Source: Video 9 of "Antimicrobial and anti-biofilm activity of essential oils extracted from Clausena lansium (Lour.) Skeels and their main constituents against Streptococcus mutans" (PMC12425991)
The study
The authors extract essential oils from the leaves, seeds and peels of Clausena lansium, measure their main constituents, and test what the oils do to growth, biofilm formation and virulence gene expression in the dental caries bacterium S. mutans UA159.

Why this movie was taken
It is one of a set of live recordings of single wells of a 96-well plate: blank medium, untreated bacteria, and bacteria with each oil at three doses. Going by the file number and supplementary list, this well holds S. mutans in BHI broth with peel oil (EOP) at 2.00 mg/mL, the highest of its three filmed doses (0.50, 1.00, 2.00). Single greyscale view on a Lionheart FX live cell imager, 4x; no stain or fluorescent marker is mentioned. Plate kept at 37°C, 5% CO2. The paper states one image every 30 min for 48 h; the file has 71 frames and no printed clock, so the exact time per frame is unsure. Scale bar 2000 µm.

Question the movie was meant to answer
Does the appearance of the well change over time with this dose of peel oil present, and if so when and where?

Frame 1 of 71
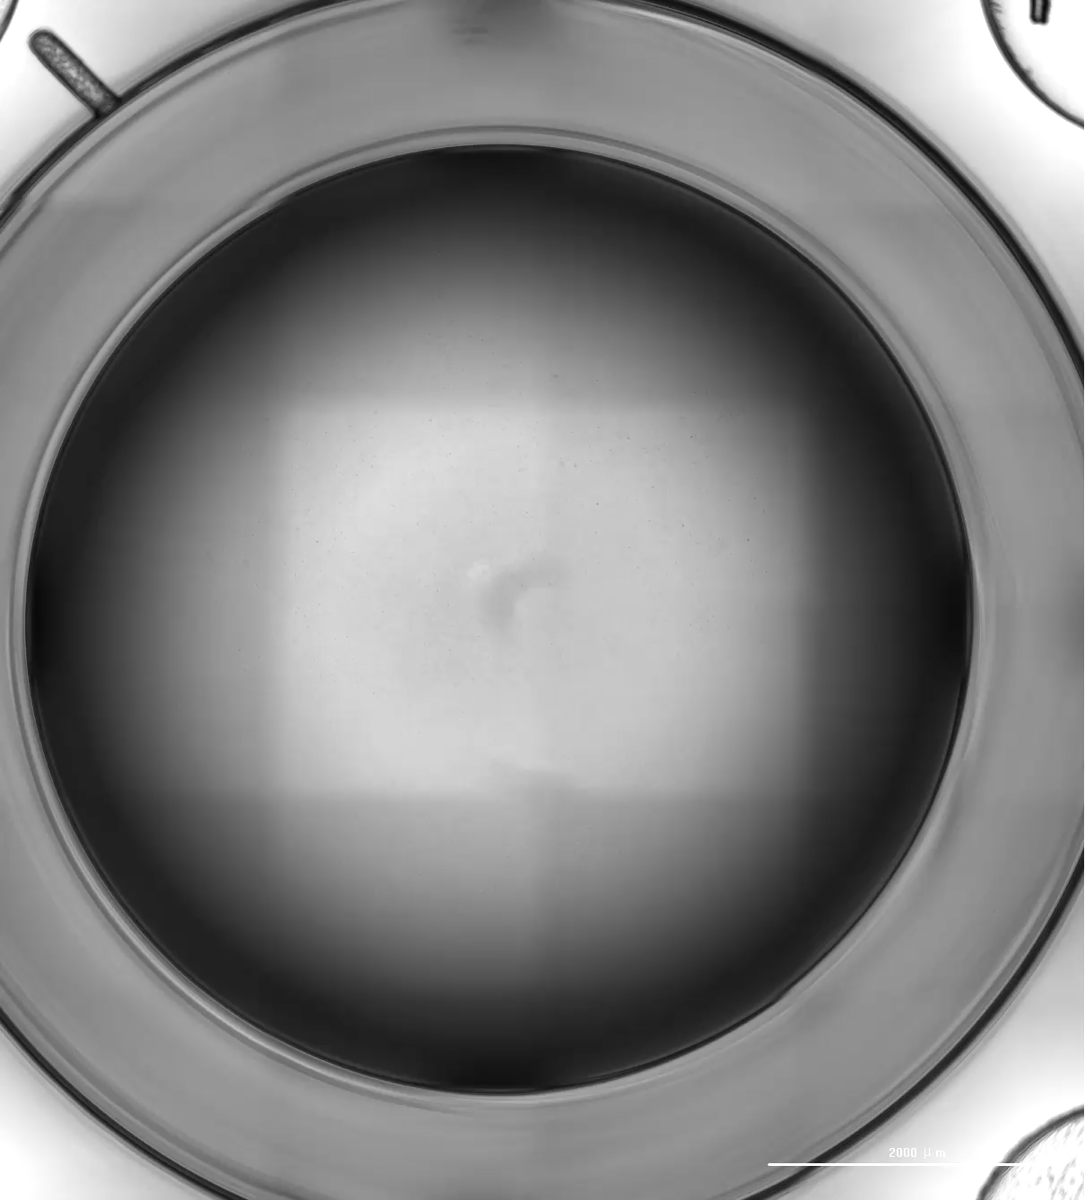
The well holds *Streptococcus mutans* UA159, a non-motile, chain-forming coccus, in warm BHI broth with peel oil at 2.00 mg/mL, the dose the supplement labels bactericidal (MBC). Left alone, such cells take up sugar, ferment it largely to lactic acid and divide. Some settle and attach through surface adhesins, and where sucrose is available, secreted glucosyltransferases build sticky glucans that bind cells into biofilm. BHI supplies mainly glucose, so aggregation here may rely less on glucan. In other work wampee peel oil is rich in the terpene β-phellandrene (PMC6479355), and another plant oil made *S. mutans* membranes leak enzyme and nucleic acids (PMC10494717). Peel oil probably acts similarly, weakening the proton gradient and ATP supply. The experiment asks whether this dose delays or prevents visible accumulation of cells.

At the start the bacteria have formed no recognisable biofilm, but the broth is dimmer than in the blank and untreated wells. Starting brightness falls step by step from the lowest to the highest peel oil dose, so dispersed oil is the likely cause of this haze; the inoculum alone barely dims the untreated well. Tiny dark specks are scattered through the broth and are almost absent from the blank and untreated wells, so oil droplets, or cells stuck to oil, are more likely than free clumps. Single cocci are not resolved at 4x. The curved shadow near the centre and the dark rim are probably out-of-focus oil or liquid-surface optics, not growth.

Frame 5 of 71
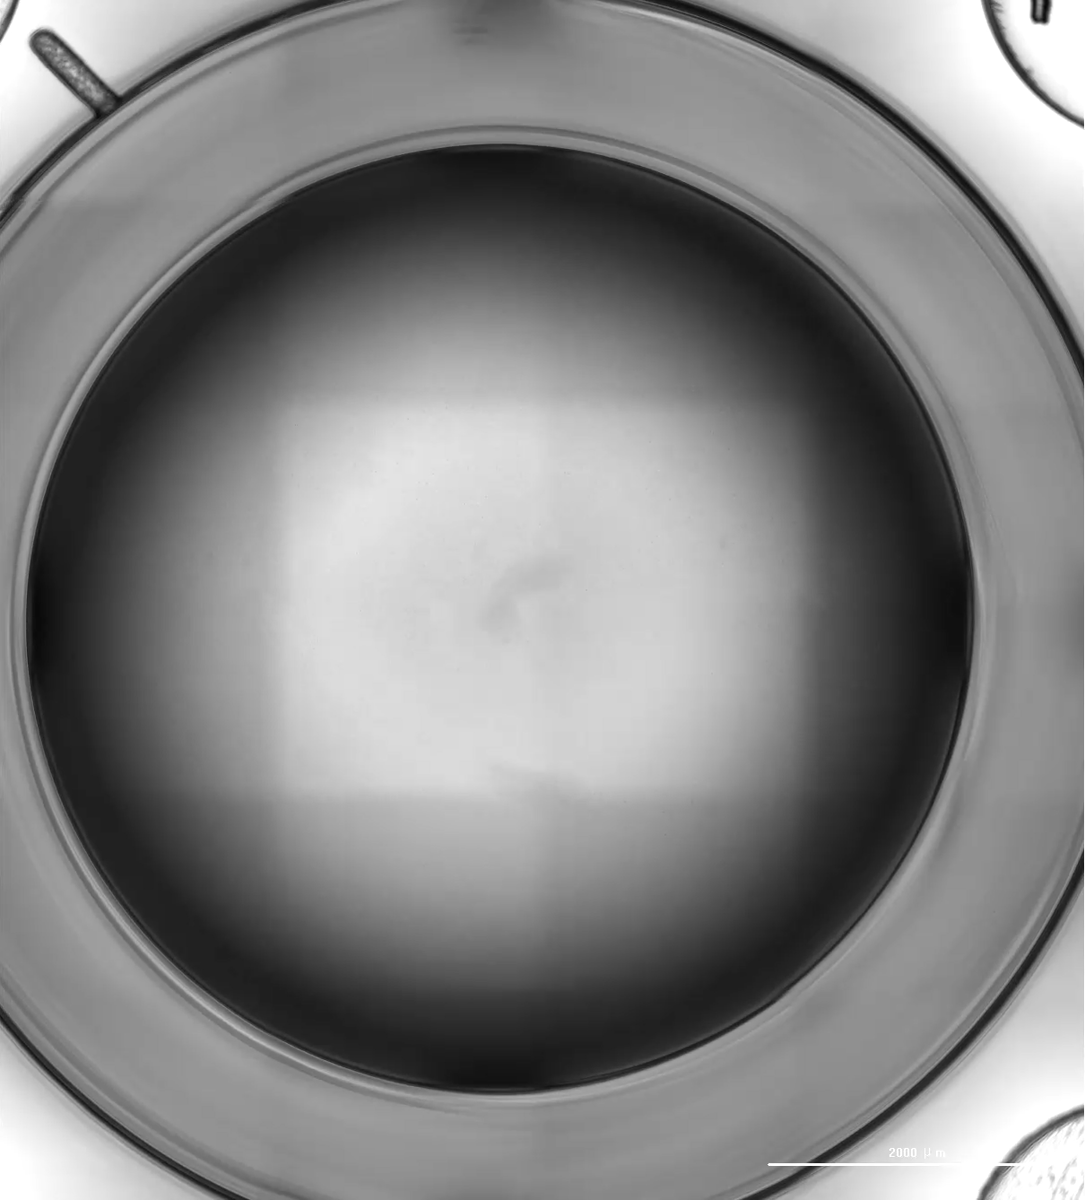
The bacteria build nothing visible on the well floor over what is about two hours if the stated 30 min interval holds. Instead the broth clears: the centre is about 4% brighter than at the start, the opposite of what light-scattering cells would do. The untreated well has already lost about 15% of its brightness by this frame and become grainy, so the cells here are not simply sharing a normal lag. This is an early sign of restraint by the peel oil, though a small inoculum in this one well could look similar.

Most of the specks seen at the start have gone, and few kept their place from one frame to the next before they went. Growing, attached clumps should persist or enlarge, so oil droplets that floated, merged or dispersed fit better, and their loss fits the clearing haze. A small focus change could hide some of them. A few faint specks on either side of the centre do stay put. The central shadow changes outline without spreading, unlike a colony.

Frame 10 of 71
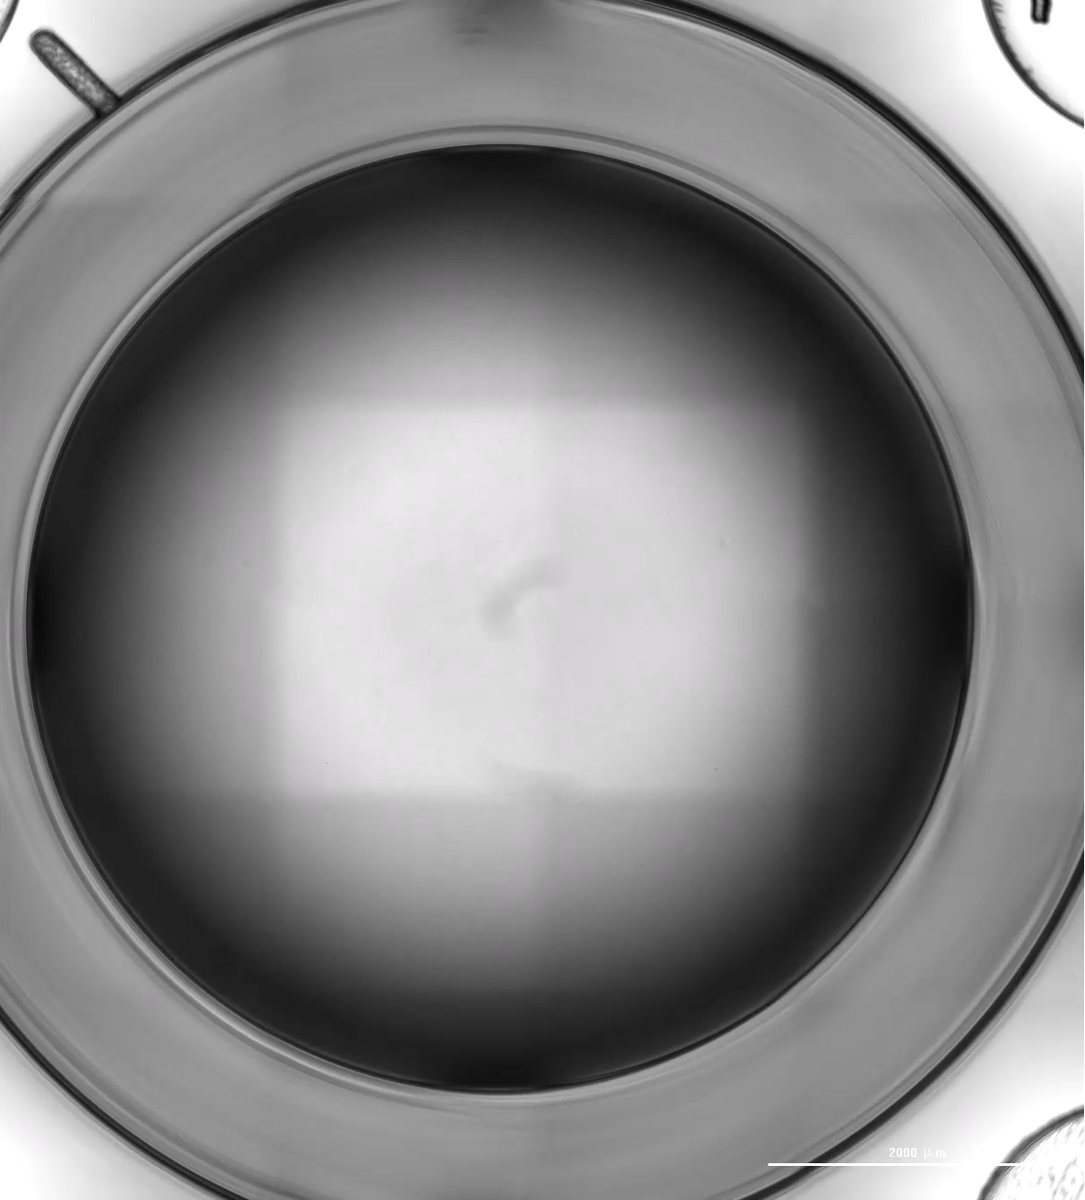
*S. mutans* still makes no visible clumps, film or clouding, now about 4.5 h in if the 30 min interval holds. The centre keeps brightening steadily, about 8% above the start, whereas a growing population would scatter light and darken it. The untreated well, on the same schedule, has lost more than four fifths of its brightness by now, so healthy cells in this broth have already left lag and clouded the well. Restraint by the oil is therefore the likely reading here, although a poor inoculum in this particular well cannot be excluded. If the oil is acting, cells are probably spending ATP on pumping protons out across leaky membranes rather than on dividing.

The steady clearing probably reflects dispersed oil merging, dissolving or evaporating. A few specks hold their places on either side of the centre without enlarging, while other pinpoints come and go. The central shadow stays in place; its subtle reshaping and a brief bright spot beside it suggest an oil or condensation droplet bending light.

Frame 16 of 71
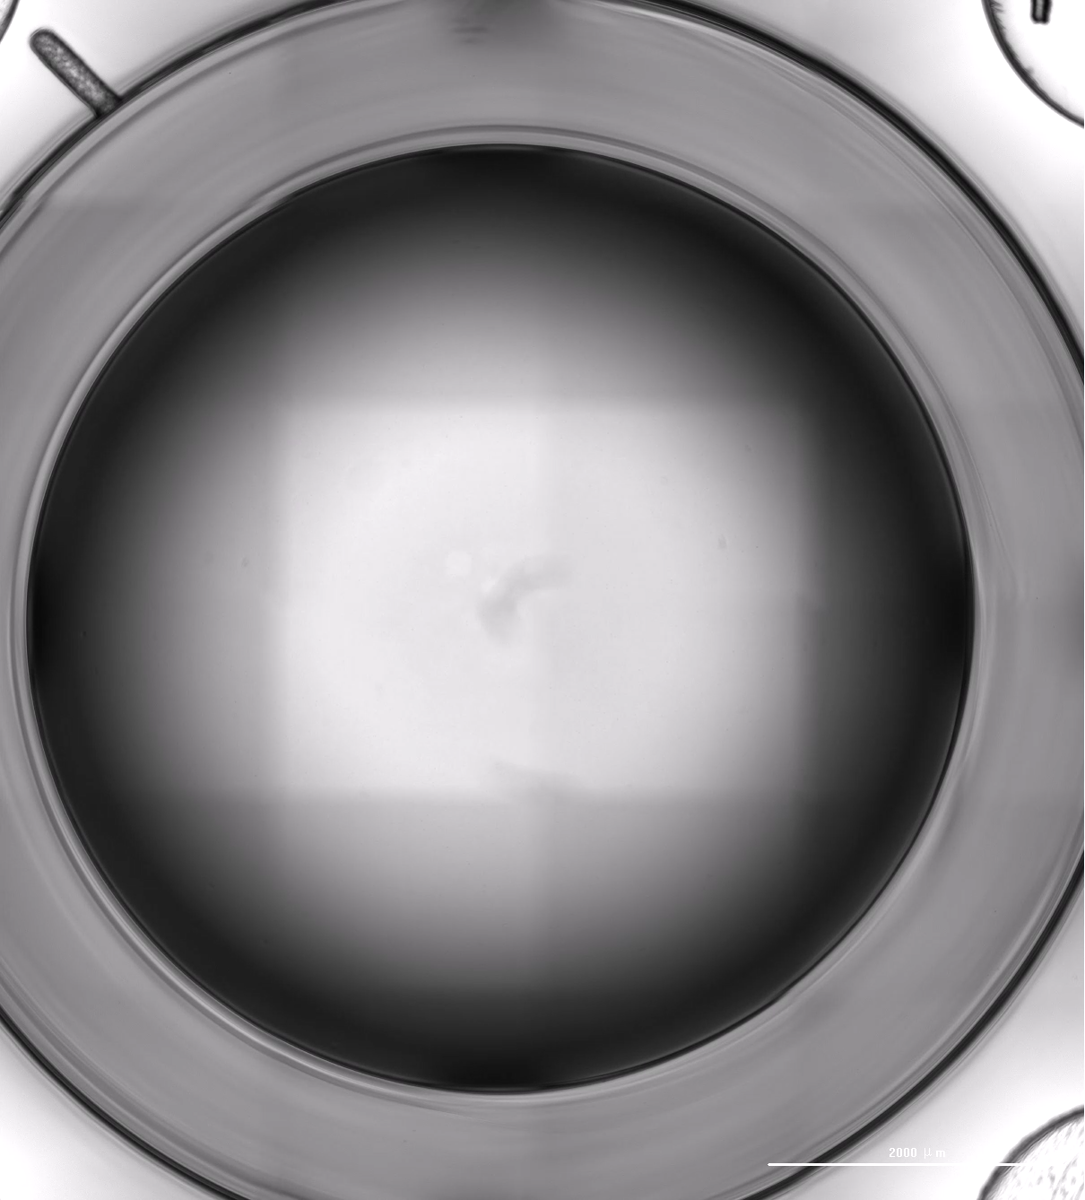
*S. mutans* still shows no spreading film or clouding at about 7.5 h, if the 30 min interval holds. The broth is now about 12% brighter than at the start, while the surrounding plate plastic has not changed, so lamp drift does not explain it. The blank well changes far less, which points to the oil: its haze is probably clearing as droplets merge, dissolve or evaporate. Meanwhile the untreated well is nearly opaque, and at a quarter of this oil dose grains and small dark clumps are spreading. Lag no longer explains the quiet here, and restraint by the oil is the better explanation. Membrane damage by oil terpenes could hold cells back, but the movie cannot separate killed cells from living, non-dividing ones, or exclude growth below detection.

Two specks on opposite sides of the centre hold the positions they have kept since the first hours and look more distinct. They could be attached clumps or debris sharpened by focus and clearing broth, and no new growth spreads around them. Round bright spots emerge beside the central shadow and shift over successive frames, probably oil or condensation droplets acting as small lenses rather than colonies.

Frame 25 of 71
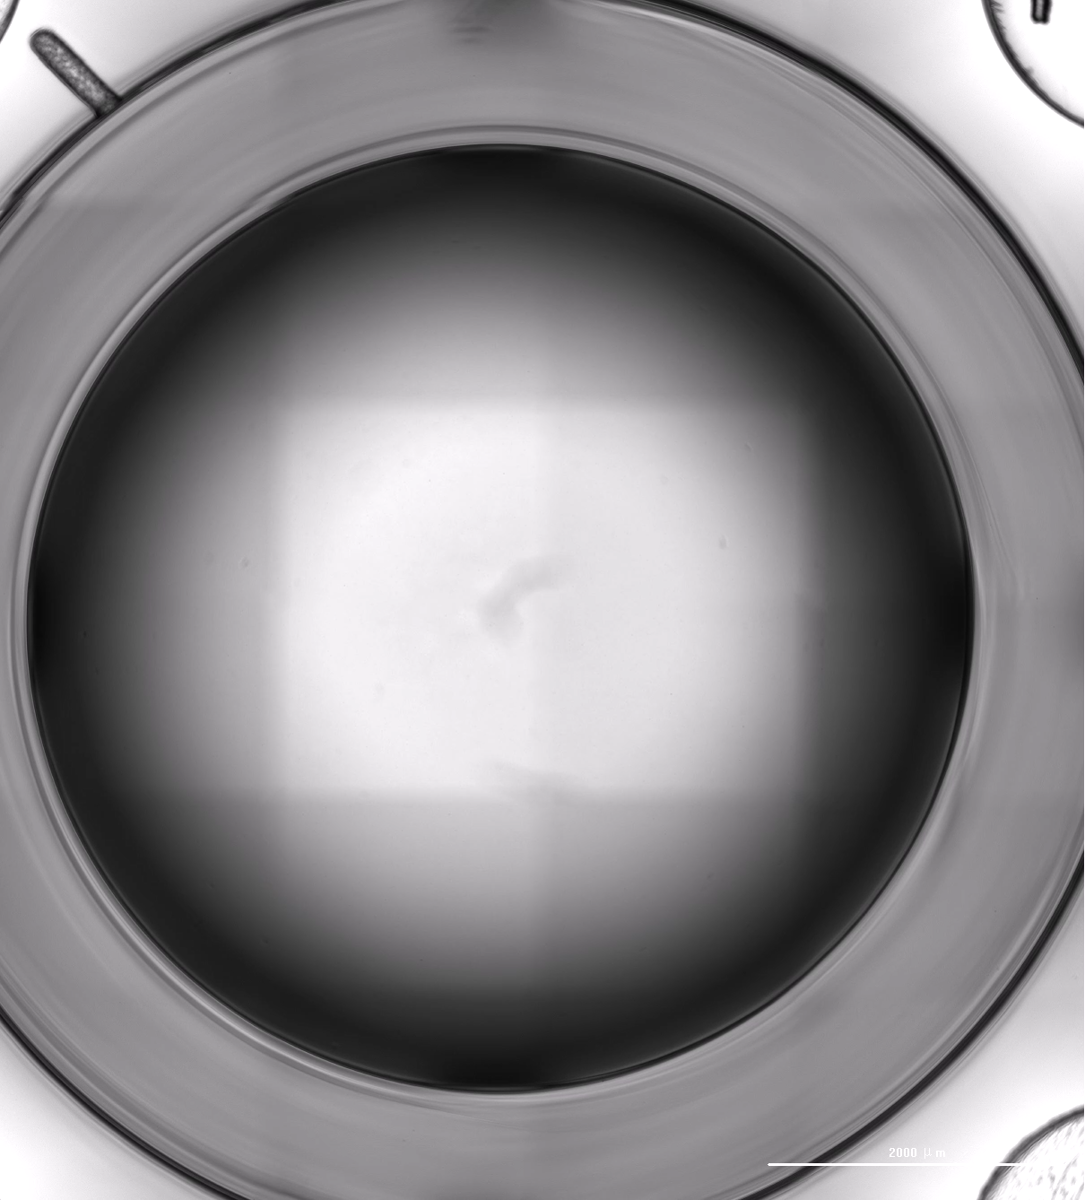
*S. mutans* still produces no visible biofilm or clouding at about 12 h, or nearer 16 h if the 71 frames span the full 48 h. The broth goes on clearing and is about 15% brighter than at the start, though each step is now smaller. The untreated well has long been opaque, and the well with a quarter of this oil is filling with dark clumps, so simple lag is no longer a credible explanation. Restraint by the peel oil is the likely one. A poor inoculum in this single well is not strictly excluded, and clear broth cannot tell killed cells from stalled ones.

The two fixed specks, one of them about 50 to 60 µm across, neither enlarge nor seed growth around them, so they are probably debris or inactive clumps. A few other faint specks are also stationary, too small and sparse to call growth. The round bright spots shift, fade and are almost gone, which fits droplets evaporating, merging or dispersing; they do not measure how much oil still reaches the cells.

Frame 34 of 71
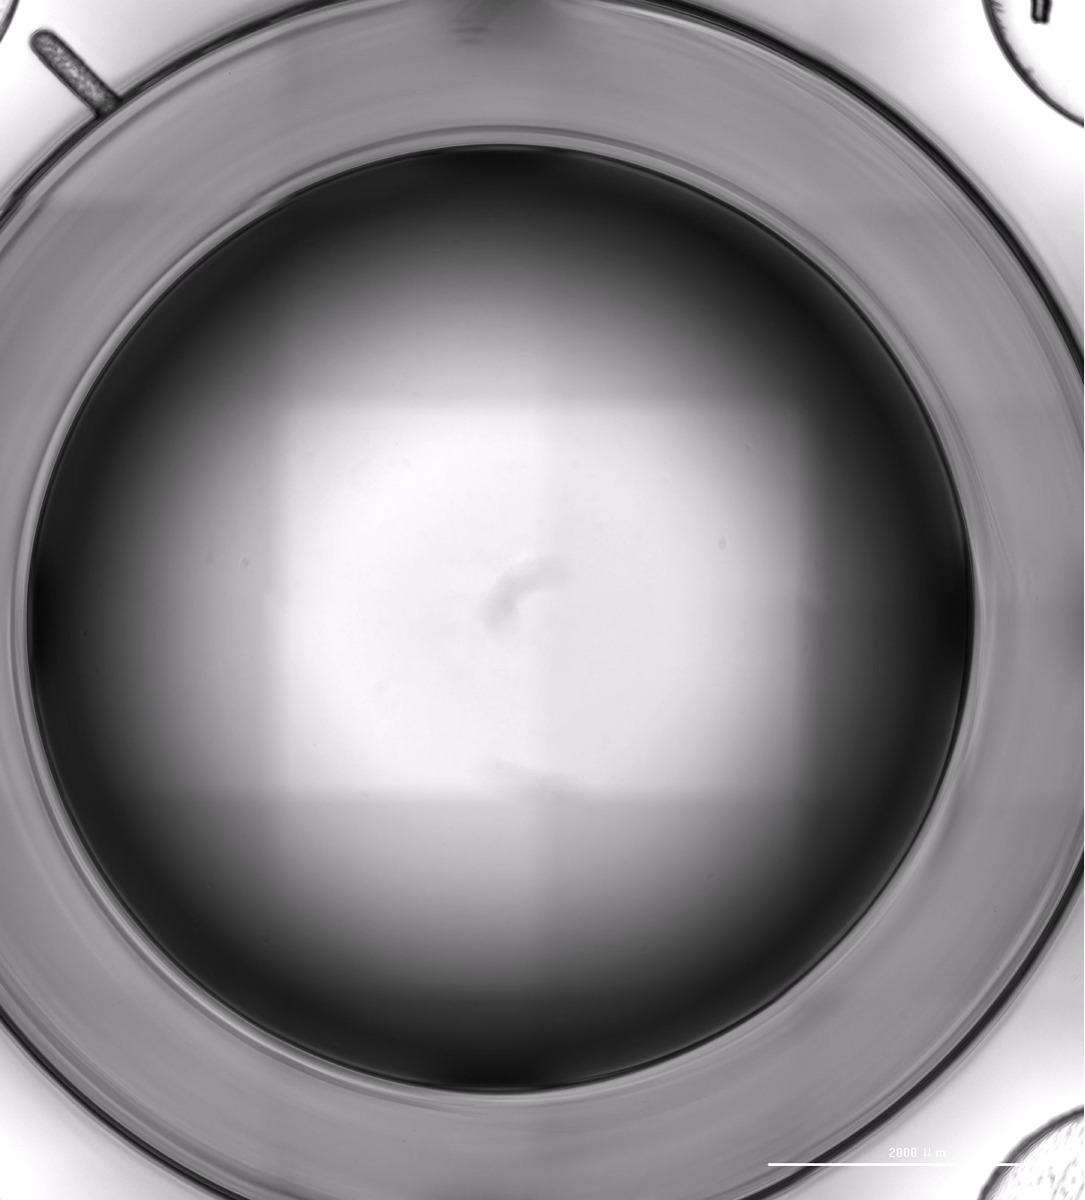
*S. mutans* remains without visible film or clouding at about 16.5 h, or nearer 23 h if the file spans the full 48 h. The broth is still brightening, now only about 2% over this interval, so the cells have not measurably escaped whatever holds them back. If the clearing means that oil is leaving the broth, its loss has not yet allowed detectable regrowth. That could mean enough oil remains in the broth or membranes, or that too few cells survived to recover quickly. The movie cannot choose between these. At half this dose a dark clump has reached roughly 100 µm, and at a quarter of it clumps cover much of the floor, so bacteria clearly were able to grow in companion wells and a general inoculum failure is unlikely.

A fainter speck lies beside one of the two fixed specks, where it has been since well before this interval. It could be a settled particle or a small inactive clump, but neither it nor its neighbour enlarges and no patch spreads around them. The central shadow persists with only minor reshaping, unlike an expanding biofilm.

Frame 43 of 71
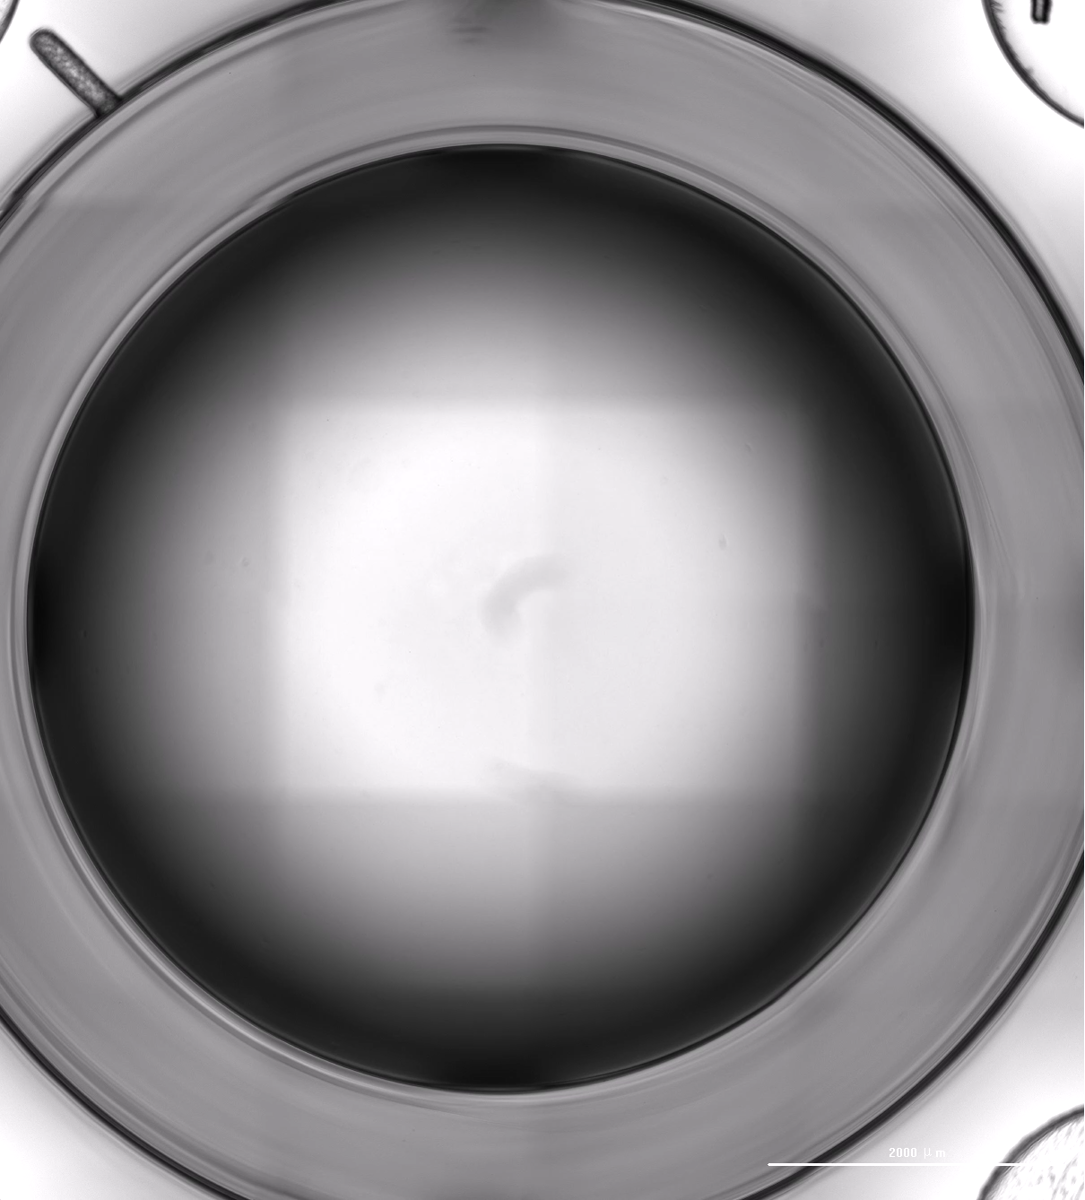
*S. mutans* still forms no visible film or clouding at about 20.5 h, or nearer 29 h if the file spans the full 48 h. The broth gains another 1% or so in brightness, and the paired specks and the speck opposite them stay put without enlarging or seeding a patch. At half this dose the bacteria have formed several dark clumps, the largest about 140 µm across, so partial restraint lets growth show locally by now; nothing comparable appears here. Sustained restraint or killing of most cells by the oil fits best. Very rare survivors could still be too few to see: at the 1.8 h doubling time reported for UA159 in BHI (PMC8264796), one cell would need roughly 30 h to build a clump of about 50 µm.

Round bright spots reappear beside the central shadow, shift slightly and fade again. Condensation that repeatedly forms and clears, or mobile droplets, fits this better than a one-way loss of oil. The spots therefore say little about how much oil still acts on the cells.

